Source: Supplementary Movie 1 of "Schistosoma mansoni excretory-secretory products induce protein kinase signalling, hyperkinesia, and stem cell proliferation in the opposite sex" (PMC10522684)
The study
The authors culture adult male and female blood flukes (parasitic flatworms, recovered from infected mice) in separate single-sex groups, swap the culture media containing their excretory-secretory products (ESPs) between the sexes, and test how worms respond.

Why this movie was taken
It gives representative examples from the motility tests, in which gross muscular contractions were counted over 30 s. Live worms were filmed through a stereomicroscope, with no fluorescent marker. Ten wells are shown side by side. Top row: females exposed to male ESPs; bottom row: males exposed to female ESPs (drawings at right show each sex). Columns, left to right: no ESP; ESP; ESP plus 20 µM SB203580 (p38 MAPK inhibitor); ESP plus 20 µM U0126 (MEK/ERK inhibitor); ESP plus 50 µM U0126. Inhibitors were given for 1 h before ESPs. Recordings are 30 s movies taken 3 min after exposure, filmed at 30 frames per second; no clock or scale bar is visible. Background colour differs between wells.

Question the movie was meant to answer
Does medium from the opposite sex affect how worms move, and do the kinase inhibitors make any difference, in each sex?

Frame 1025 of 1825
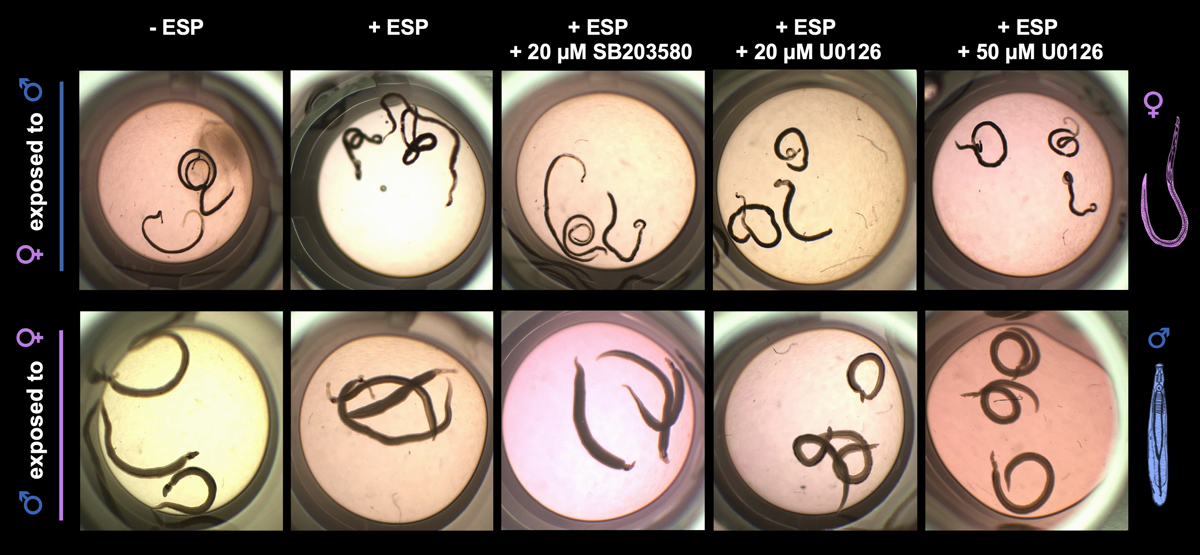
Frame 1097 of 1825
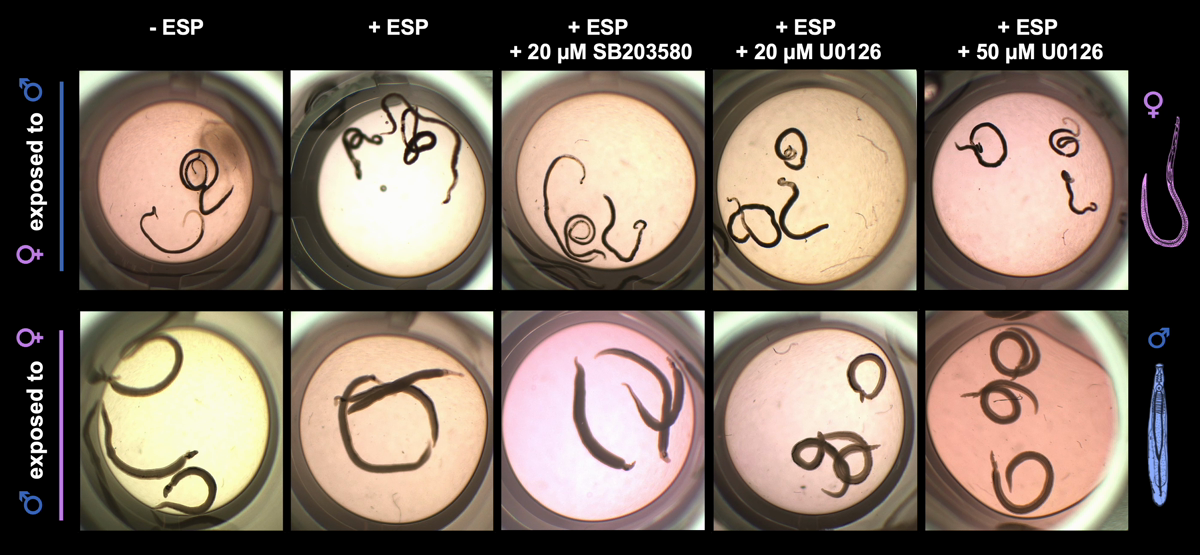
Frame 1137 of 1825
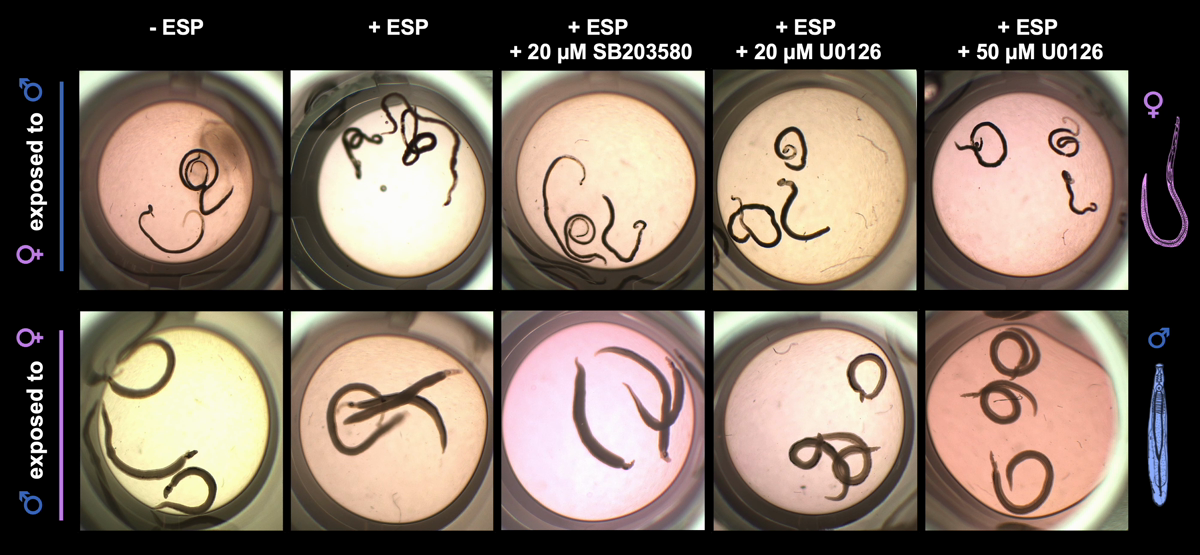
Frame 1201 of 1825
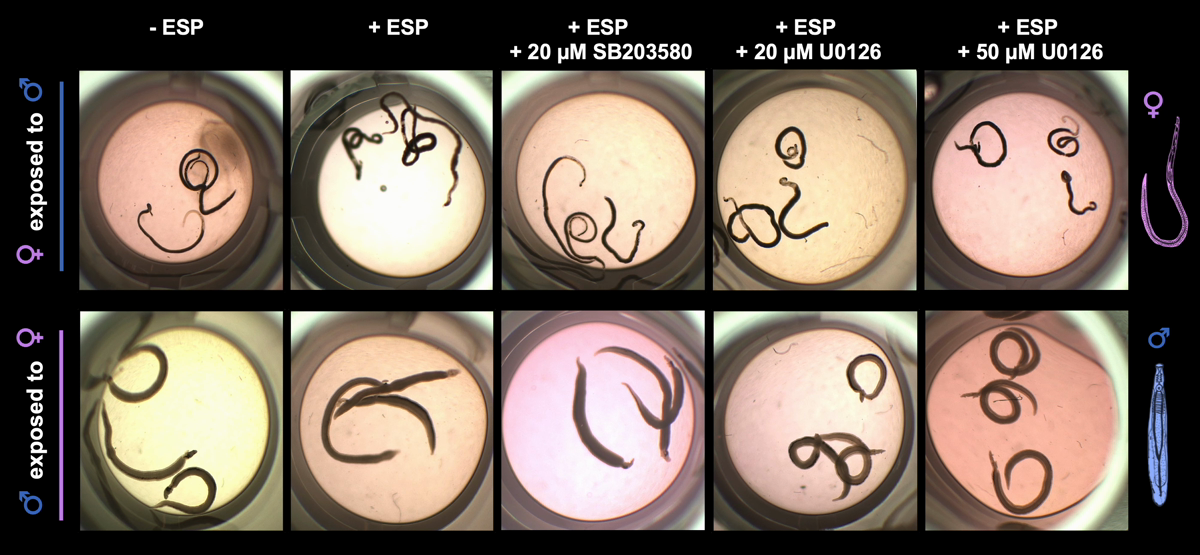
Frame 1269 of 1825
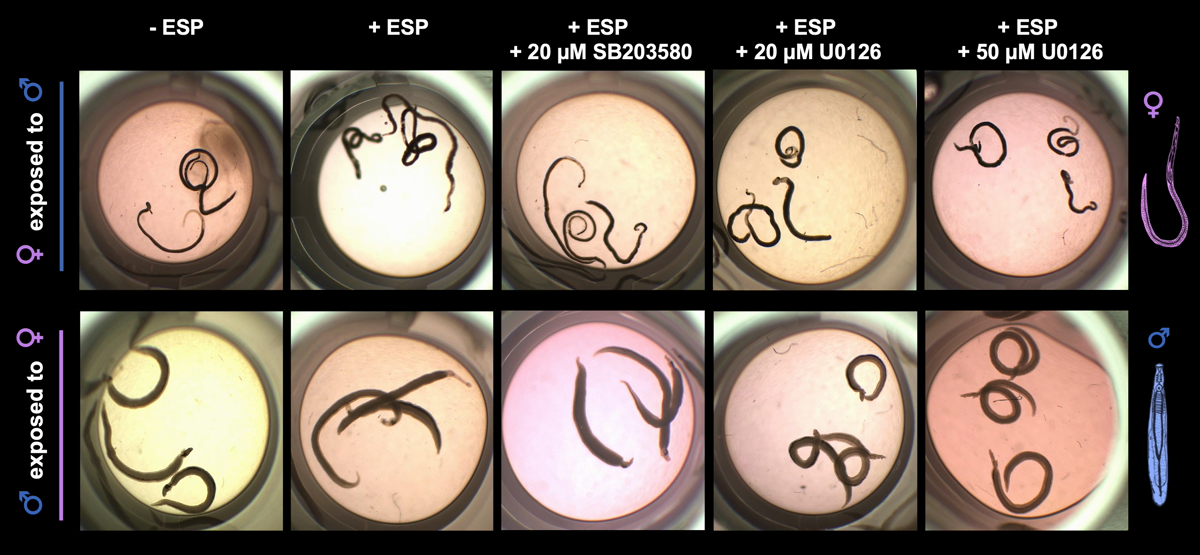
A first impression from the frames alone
One male switches from slow bending to an irregular burst of fast closures and slower reopenings. For about 1000 frames this male bends and extends slowly. Within some 20 frames it then doubles back and begins repeated trunk closures, each lasting about 4-8 frames, with reopening much slower. Successive closures are 23-76 frames apart. The abrupt switch suggests a separate fast motor programme, perhaps a pattern generator being recruited, rather than a gradual rise in drive. Only one of the three worms does it, so a link to female ESP is inference; entanglement or an individual escape response could also explain it.

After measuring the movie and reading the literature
One male fluke thrashes as its sucker frees
In one of three male blood flukes bathed in female-conditioned medium, slow movement gave way to fast folding and slower reopening within about 8 frames of its ventral sucker appearing to come free; whether release caused the change is untested.

Cause could not be tested: this is one switch in 1 of 3 males, in 1 of 10 wells, with no other movie and no second sucker release to compare.

The switch itself is real. In the well of males given female medium, frame-to-frame change has its best break at frame 1001 and rises about six-fold in median; no other well comes near it. The background is still, and blurred trunks show genuine speed. The tail tip, which had moved about 2 px per 4 frames, closes by 13-46 px and reopens mostly at about 10 px (hand-read). Closures are 24-80 frames apart. No rhythm was detected, though that test was weak. The burst lasts until recording stops at 1489.

The first reader did not mention the ventral sucker. In sampled frames from 161 to about 997 it is a dark ring seen face-on at an almost fixed place, as a sucker pressed to the dish would look, though a neighbour's head hides it at 961-989. At 1001 it is side-on and stalked; by 1009 the front has swung inward and the whole trunk moves. Its drift between sampled frames is at most 0.5 px per 4 frames before, median 2.85 after, with coarser sampling before.

I favour release from an anchor: an attached worm sweeps only its free part, a released one can fold its whole body. That adhesion is what the ring shows is inferred; that release permits the fast motion is untested. Several findings speak against a simple version. A neighbour with its sucker side-on does not thrash. Three coiled, apparently unattached inhibitor-treated males hardly move. Head-region activity began rising near 965, so drive may have risen first, with release as its consequence.

A separate fast motor programme is neither shown nor excluded. Speeds before and after overlap, and the test for two classes was not decisive. Contact-triggered escape also remains possible at onset, but earlier head contacts did nothing, and 3 of 9 closures began in open water.

Fig. 6 and Supplementary Fig. 8 plot contractions per 30 s or fold changes, with large spread among worms; passages read do not discuss timing or attachment. PMC4055629 scored male attachment and tail speed and found both altered by kinase inhibitors. What is left as new is both changing in one worm within about 8 frames. Scoring sucker state alongside contractions in isolated males, with and without female medium, would test the link.

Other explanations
1. Separate fast motor programme or pattern generator (0.2). For: abrupt step and closing/opening asymmetry in 1 worm. Against: no rhythm detected (weak test); overlapping speeds; loss of anchorage at the same moment. The test for two speed classes was not decisive: multi-component fits were also preferred for pre-onset data alone. It is neither shown nor excluded.

2. Escape from entanglement or head contact (0.2). For: the two anterior ends overlap at 961-1005, just before the burst. Against: they also touch near 321 and 881-941 with no burst. Closures at 1137, 1161 and 1209 (3 of 9) start with the tail tip in open water; 1037, 1105 and 1365 (3 of 9) follow near-contact with a worm or the wall; the other 3 were not classified.

3. General rise in drive from female medium, without a distinct mode (0.15). For: the paper's counts rise, and head activity rose before the trunk. Against: 2 of 3 males in the same well do not switch.

4. Splice, dropped frames or well knock (under 0.03): blur, a still background and no duplicates at onset speak against it.

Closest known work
Nearest: PMC4055629 (opened in passages). Same species, overlapping authors; scores male ventral sucker attachment and tail-tip velocity. Control males stayed attached for the first 24 h; U0126 caused detachment, faster tips and 'jerky' behaviour. Same: attachment and motility change together. Left as new: both changing in one worm within about 8 frames, in female-conditioned medium without a drug, n=1.

PMC10522684 (opened, source): same movie and hyperkinesia; no within-recording timing or sucker state in the passages read.

PMC3894222 (opened in passages): a serotonin receptor drives schistosome motor activity; drive, not bursts.

PMC6894859 and PMC9362985 (search abstracts only): planarian switch from gliding to oscillatory scrunching; no regular oscillation was detected here.

PMC3542114 (search abstract only): active PKA in adult S. mansoni suckers and musculature.

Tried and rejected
Automatic tail-tip tracking failed after about frame 1020 (jumped to another worm's head), so burst tips were hand-read. A left-extent measure of anchorage returned the crop limit throughout and says nothing. Mixture models for two speed classes were not decisive. The autocorrelation test found no rhythm but had no positive control. The no-ESP male episode at 365-425 is a slow sweep, not folding. Nine searches found no matching description of movement bouts or sucker-release bursts in adult schistosomes; they cover open papers' titles and abstracts only.

